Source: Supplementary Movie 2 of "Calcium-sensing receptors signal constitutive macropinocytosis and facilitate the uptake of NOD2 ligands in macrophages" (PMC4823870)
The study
The authors study how primary human monocyte-derived macrophages and dendritic cells take up extracellular fluid by macropinocytosis, with and without added growth factor, and test whether extracellular calcium, the calcium-sensing receptor CaSR and downstream signalling play a part.

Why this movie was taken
It is the untreated control for a companion movie of cells given a CaSR antagonist. Human monocyte-derived macrophages, cultured for 7 days with M-CSF, are filmed live in calcium-containing medium; the caption mentions no drug or growth factor during filming. Imaging is differential interference contrast (DIC): greyscale, no fluorescent marker, with shading that reflects optical gradients rather than any specific molecule. Single panel with several cells, some cut off by the frame edge. One image every 30 s, stated as 15 min in total, played at 7 frames per s; the file has 39 frames, somewhat more than that timing implies, so the exact duration is unsure. No printed clock or scale bar is visible.

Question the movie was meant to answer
What do the surface and edges of untreated macrophages do over time in calcium-containing medium?

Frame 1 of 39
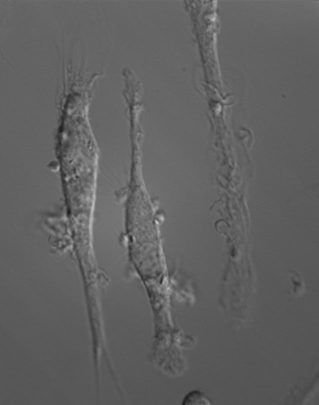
These are human macrophages matured from blood monocytes in M-CSF, and the parts to watch are the plasma membrane and the actin beneath it. In macrophages generally, branched actin pushes thin sheets off the surface as ruffles; some curl into cups, and when a cup's rim fuses, it seals extracellular fluid into a macropinosome. Other work shows that macrophages can do this constitutively, without added growth factor, and the study asks whether external calcium, sensed by the G-protein-coupled receptor CaSR, sustains that activity. These untreated cells set the baseline for the antagonist movie.

The cells are already spread and polarised, with spindle-shaped bodies drawn into long processes, and their surfaces look active. Folded or rounded protrusions stand off the flanks of the two neighbouring spindle cells, and one of these cells ends in a frilled, fan-like tip. A third cell extends a long, thin process covered in curled, loop-like folds, which are probably ruffles, some perhaps closing into cups. Fine straight fibres at one end of another cell could be filopodia or retraction fibres left by a withdrawing edge. The cytoplasm is granular, but DIC cannot identify macropinosomes among other organelles, and a single frame cannot show whether the folds are moving or any cup is sealing.

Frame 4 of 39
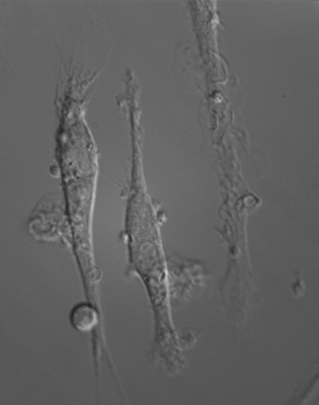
The macrophages are ruffling continuously with no growth factor added, and the movement resolves the question left by the first frame: the folds are live protrusions. Over about 90 s, the two spindle cells keep their bodies almost still while the clusters on their flanks push outward and refold from one image to the next, so the activity is local to patches of cortex and not part of whole-cell migration. Rapid turnover of branched actin, with assembly lifting the sheets and disassembly letting them collapse, is the likely driver.

Some folds curl as they move. On one cell's tail, a loose loop flattens, then reappears as a smaller ring against the process, and a compact ring appears at the edge of the third cell's process. These could be closing cups, but DIC does not show whether fluid has been sealed in. The round cell that arrives and shifts position quickly is probably loosely attached or drifting.

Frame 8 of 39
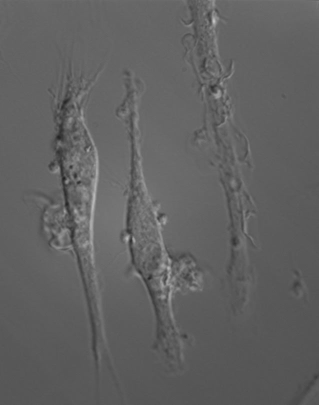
The macrophages keep rebuilding ruffles at the same patches of cortex, so each sheet is short-lived but the site lasts. Over about 2 min, the first spindle cell's broad flank ruffle shrinks to a ragged remnant while a smooth-edged sheet rises just beside it. By this frame the two form a rounded, folded lobe against the body, with a thin sheet sweeping off its far side. Actin regulators probably stay concentrated at this patch, restarting branched assembly as older sheets disassemble. The neighbour's flank cluster also persists, while the side lobe at its frilled tip withdraws to a small knob.

Both candidate cups disappear. The ring on the first cell's tail shrinks and is gone within about a minute, which fits either closure or collapse; the third cell's ring loosens into linear folds, favouring collapse. That cell raises new curled sheets elsewhere along its process. The round cell has left the field, supporting loose attachment or drift.

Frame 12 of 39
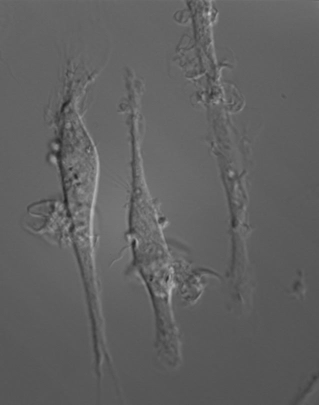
The macrophages are now showing two patterns of ruffling: the spindle cells keep renewing fixed patches, while the third cell's activity moves along its process. Over about 2 min, folds along that cell's lower flanks flatten, and large curled sheets and round loops rise higher up, on both sides. So the earlier idea of lasting sites holds for the spindle cells but not here; probably the signals that trigger branched actin assembly have shifted, or limited actin machinery is being reused elsewhere.

On the first spindle cell, a sheet curls into a ring about midway through the interval, then appears smaller within the folded cluster as a new, long, doubled-over sheet extends outward. That looks like a closing cup, but simple refolding would fit too, and no vesicle can be traced inward. A small flap also rises on its opposite flank. The neighbour's cluster throws out a thin, sweeping sheet, while a slender, filopodium-like projection becomes longer and clearer on its other side.

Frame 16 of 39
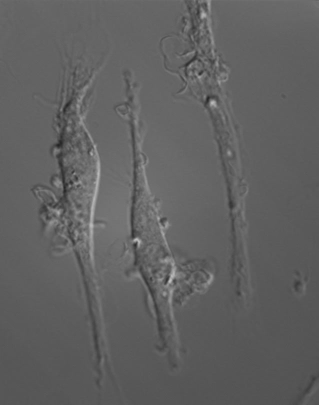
The macrophages keep ruffling, but the third cell now gathers its membrane activity into one zone. Over about 2 min its scattered loops shrink or merge into a dense cluster, and within the last minute a broad, thin sheet with a curved rim unfolds from one flank while the process below turns smoother. A dark granule in that smoothing process travels steadily toward the active zone, so material in or on the process is moving the same way as the ruffling, perhaps by organelle transport or inward cortical flow. Upstream signalling probably concentrates branched actin assembly in the active zone.

The spindle cells still renew their old patches. The first cell's doubled-over sheet folds back into its cluster within about a minute, then a new loop rises beside it. A straight projection, probably a small sheet seen edge-on, also stands off its otherwise smooth edge facing the neighbour. The neighbour's sweeping sheet withdraws, leaving a rounded loop at the cluster's outer edge; this could be a cup, but sealing is not visible. The neighbour also raises small loops along its upper process as its broad lower end narrows. Its supposed filopodium fades and is replaced by a faint, branched, veil-like outline, so it may have been a thin ruffle seen edge-on.

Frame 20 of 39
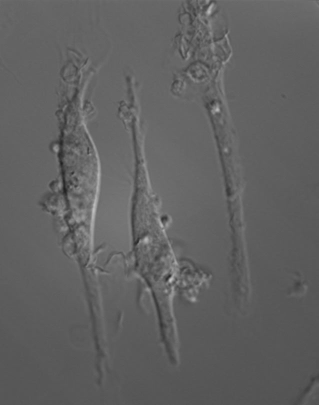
The macrophages are opening new ruffling sites while the old ones keep turning over. The neighbour's faint veil proves to be a thin sheet: it spreads across the gap toward the first cell within about a minute, its rim sharpens, then buckles. This strengthens the earlier ruffle interpretation over a filopodium. A second sheet bows off the neighbour's lower flank and then narrows. The first cell raises small flaps opposite the first sheet over the last minute; contact-triggered signalling is possible, but DIC cannot show whether the membranes touch.

The first cell also raises a loop that grows into a ring among its end fibres, so that end can ruffle whatever the fibres are. Its flank folds become compact as a rounded lobe swells lower down. The neighbour's candidate cup shrinks and disappears into its cluster, consistent with sealing or collapse. A refractile body, held on the neighbour's gap-facing edge since the first image, moves inward by about a third of the body's width, leaving a dark remnant at the edge; particle uptake or sliding over the surface could explain this, and no cup is seen carrying it.

The third cell's broad sheet curls into a round loop within about a minute, then narrows to a folded spindle, while another sheet rises on the opposite flank. Nearby, a smooth ring with a nested outline rounds up, a cup-like shape whose sealing is not visible.

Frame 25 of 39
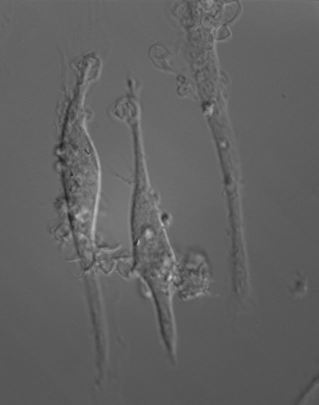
The two spindle macrophages now ruffle into the same gap, and their folds form a chain between them. The neighbour's buckled sheet curls into a wide loop within about 30 s, contracts to a smaller ring by the next image, then becomes part of linked folds that persist for at least a minute. Loss of the ring fits refolding better than a visibly completed cup. The bridge makes contact more plausible, but overlap at different heights could look the same.

The first cell's activity is shifting: image-to-image change on its outer flank falls by nearly half while change in the gap almost doubles. The outer flank is not silent; its lower lobe collapses within 30 s, and finger-like folds, a loop and a compact remnant follow. At its fibrous end, the cell draws out a thicker process among the fibres, ending in a folded cap. The neighbour's upper cluster rounds into a ring, while its flank cluster spreads into a broad sheet. Round bodies become clearer in the cytoplasm beside that cluster; they could be macropinosomes, but none is traced from a cup.

The third cell's nested ring contracts to a compact knot within about 90 s and is lost, consistent with closure or collapse. New smooth loops open higher up and on an outlying flap, so its activity keeps shifting.

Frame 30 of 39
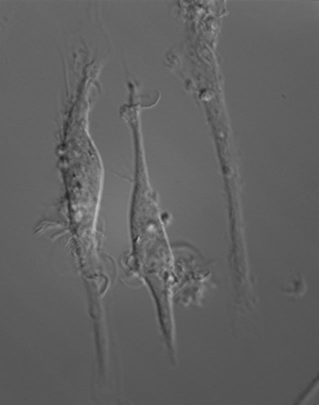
The two spindle macrophages separate their linked folds, so the bridge was temporary: either a brief touch or overlapping sheets. The link lasts one more image, then within 30 s each cell's folds lie against its own body with no visible tether. As it breaks, the first cell rounds its lower folds into a cluster of smooth loops, which shrink and crumple over about a minute. These are cup-like shapes, and some may have sealed, but none can be followed inward as a vesicle; collapse fits too. By now both cells raise thin, curved sheets into the gap again, so separation did not silence these sites, and actin assembly there probably doesn't need sustained contact.

The first cell also lengthens finger-like folds on its opposite flank over about 90 s, while its cap loosens. The neighbour's upper ring contracts before a curved sheet sweeps out on the other side, and its flank cluster sends out a broad arc.

The third cell's outlying flap and flank loops shrink as a long fold appears over its upper body.

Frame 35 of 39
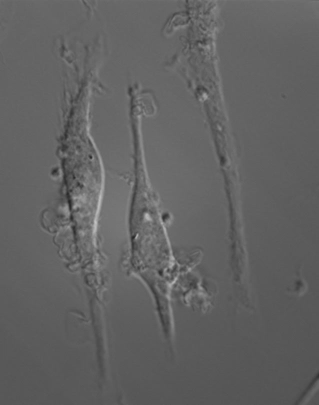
The macrophages are turning open sheets into curled, cup-like folds at several sites. At the base of the first cell's tail, sheets cross and then round into a nested ring within about 30 s; over the next minute the ring shrinks and its outline breaks up. This is one of the clearest cup-like sequences so far, but shrinkage fits rim closure or collapse, and no vesicle can be followed inward. On the opposite flank, the finger-like folds join into broad, scalloped lobes, so they were probably sheet edges and not separate fingers. The fibrous end also throws out thin, curled sheets, and a small fold opens farther down the tail, widening the active zone.

The cells' facing sheets meet or overlap again for about two images, then part by the next as the neighbour's sheet crumples against its body. So encounters across the gap recur, and each is brief. The neighbour's upper sheet curls into a ring, refolds and reopens as an angular loop. The third cell's body fold tightens into a round outline and fades as a flap rises higher up. Local actin assembly and disassembly probably drive these out-of-step cycles, since the cell bodies barely move.

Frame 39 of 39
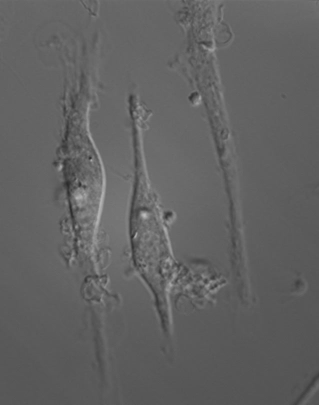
The macrophages are still ruffling vigorously at the end, so this activity is sustained throughout the recording without added growth factor. At the first cell's tail base, the shrunken nested ring is replaced within 30 s by separate folds; it may have reopened, or closed beneath new sheets, and the images cannot separate these. The same patch then raises curved sheets that round into a new cup-like loop and tighten over the last minute, though sealing is not visible. The scalloped lobes on its flank shrink to ragged remnants, while a thin, rounded sheet spreads from its fibrous end.

The neighbour's upper loop crumples, but its flank cluster becomes dense and extends outward, with a smooth loop opening beneath it. The third cell's outlying flap contracts as a sheet on the opposite flank expands, then curls smaller.

Locally renewed actin assembly probably drives this out-of-step turnover. The movie establishes active ruffling as the baseline; whether it needs calcium or CaSR, and how much fluid is taken up, requires the antagonist comparison and uptake measurements.

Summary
Macrophages push thin actin-supported sheets from their surface as ruffles; in other work, only a small fraction seal in fluid as macropinosomes (PMC6176211). At 30 s per frame, these untreated cells ruffle for about 19 min, although the stated duration is 15 min. Individual folds rise, curl and collapse within roughly 30 s to 2 min, while the cell bodies barely move and overall activity stays steady.

The neighbour's flank cluster renews itself from start to finish. The first spindle cell ruffles mainly on its outer flank until about 9.5 min; activity then rises on the gap side of its lower body and tail base, while the outer flank weakens, with a partial return around 15 to 17 min. Its fibrous end also ruffles from about 8.5 min. The third cell starts with loops along its process, then concentrates folds higher up between about 3.5 and 9.5 min, leaving the lower process smooth. The spindle cells' facing ruffles form a chain from about 11 to 12.5 min, are apart by 13 min, and meet or overlap briefly again near 15 min. Locally renewed branched actin assembly is the probable driver. Several cup-like rings form, but no sealing is visible.

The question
The movie answers this clearly for surface behaviour: untreated macrophages in calcium-containing medium ruffle continuously, without growth factor added during filming. Folds are present from frame 1, change from image to image by frame 4, and remain vigorous at frame 39. Edges behave differently by place: some patches keep renewing (neighbour's flank, throughout), while others quieten (third cell's lower process, frames 8 to 20; first cell's outer flank, frames 20 to 28).

It answers only partly whether this is macropinocytosis. Rings appear around frames 10, 18 to 20, 25 to 27, 33 and 39, but their loss fits refolding or collapse as well as closure. In other macrophages, even fully rounded ruffles can fall back unsealed when PI3-kinase is blocked (PMC8355319). Dependence on calcium or CaSR is not tested here, and only a few cells are shown.

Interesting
1. Ruffling shifts within cells. The third cell's lower process becomes smooth as its upper zone folds, and a dark granule travels the same way along that process throughout, fastest between frames 8 and 16. The first cell's activity moves from outer flank to gap side. Ruffling sites may compete for limited actin machinery or follow moving signals; the granule suggests organelle transport or inward cortical flow. The shifts are clear; the causes are guesses. Imaging Rac activity and F-actin, then activating Rac locally, could test this.

2. The first cell keeps the edge of its upper body facing the neighbour almost smooth (frames 1 to 39), although folds arise above it and below it. High membrane tension or an actomyosin cable could suppress protrusion there. The asymmetry is fairly certain, the mechanism speculative. Myosin labelling, tension probes and laser cutting of the edge would help.

3. The spindle cells raise sheets opposite each other by frame 20, and continue after separating at frame 27. Contact or a secreted cue could start ruffling, but coincidence is equally possible. Confidence is low. Three-dimensional membrane imaging of many pairs at controlled spacing, with medium flow, could separate these possibilities.

4. A refractile body on the neighbour's edge moves well inside its outline between about frames 16 and 24, then along the cell. Particle uptake is possible, but sliding over the surface would look the same in DIC. The movement is clear, the uptake uncertain. A membrane dye and optical sections would decide.

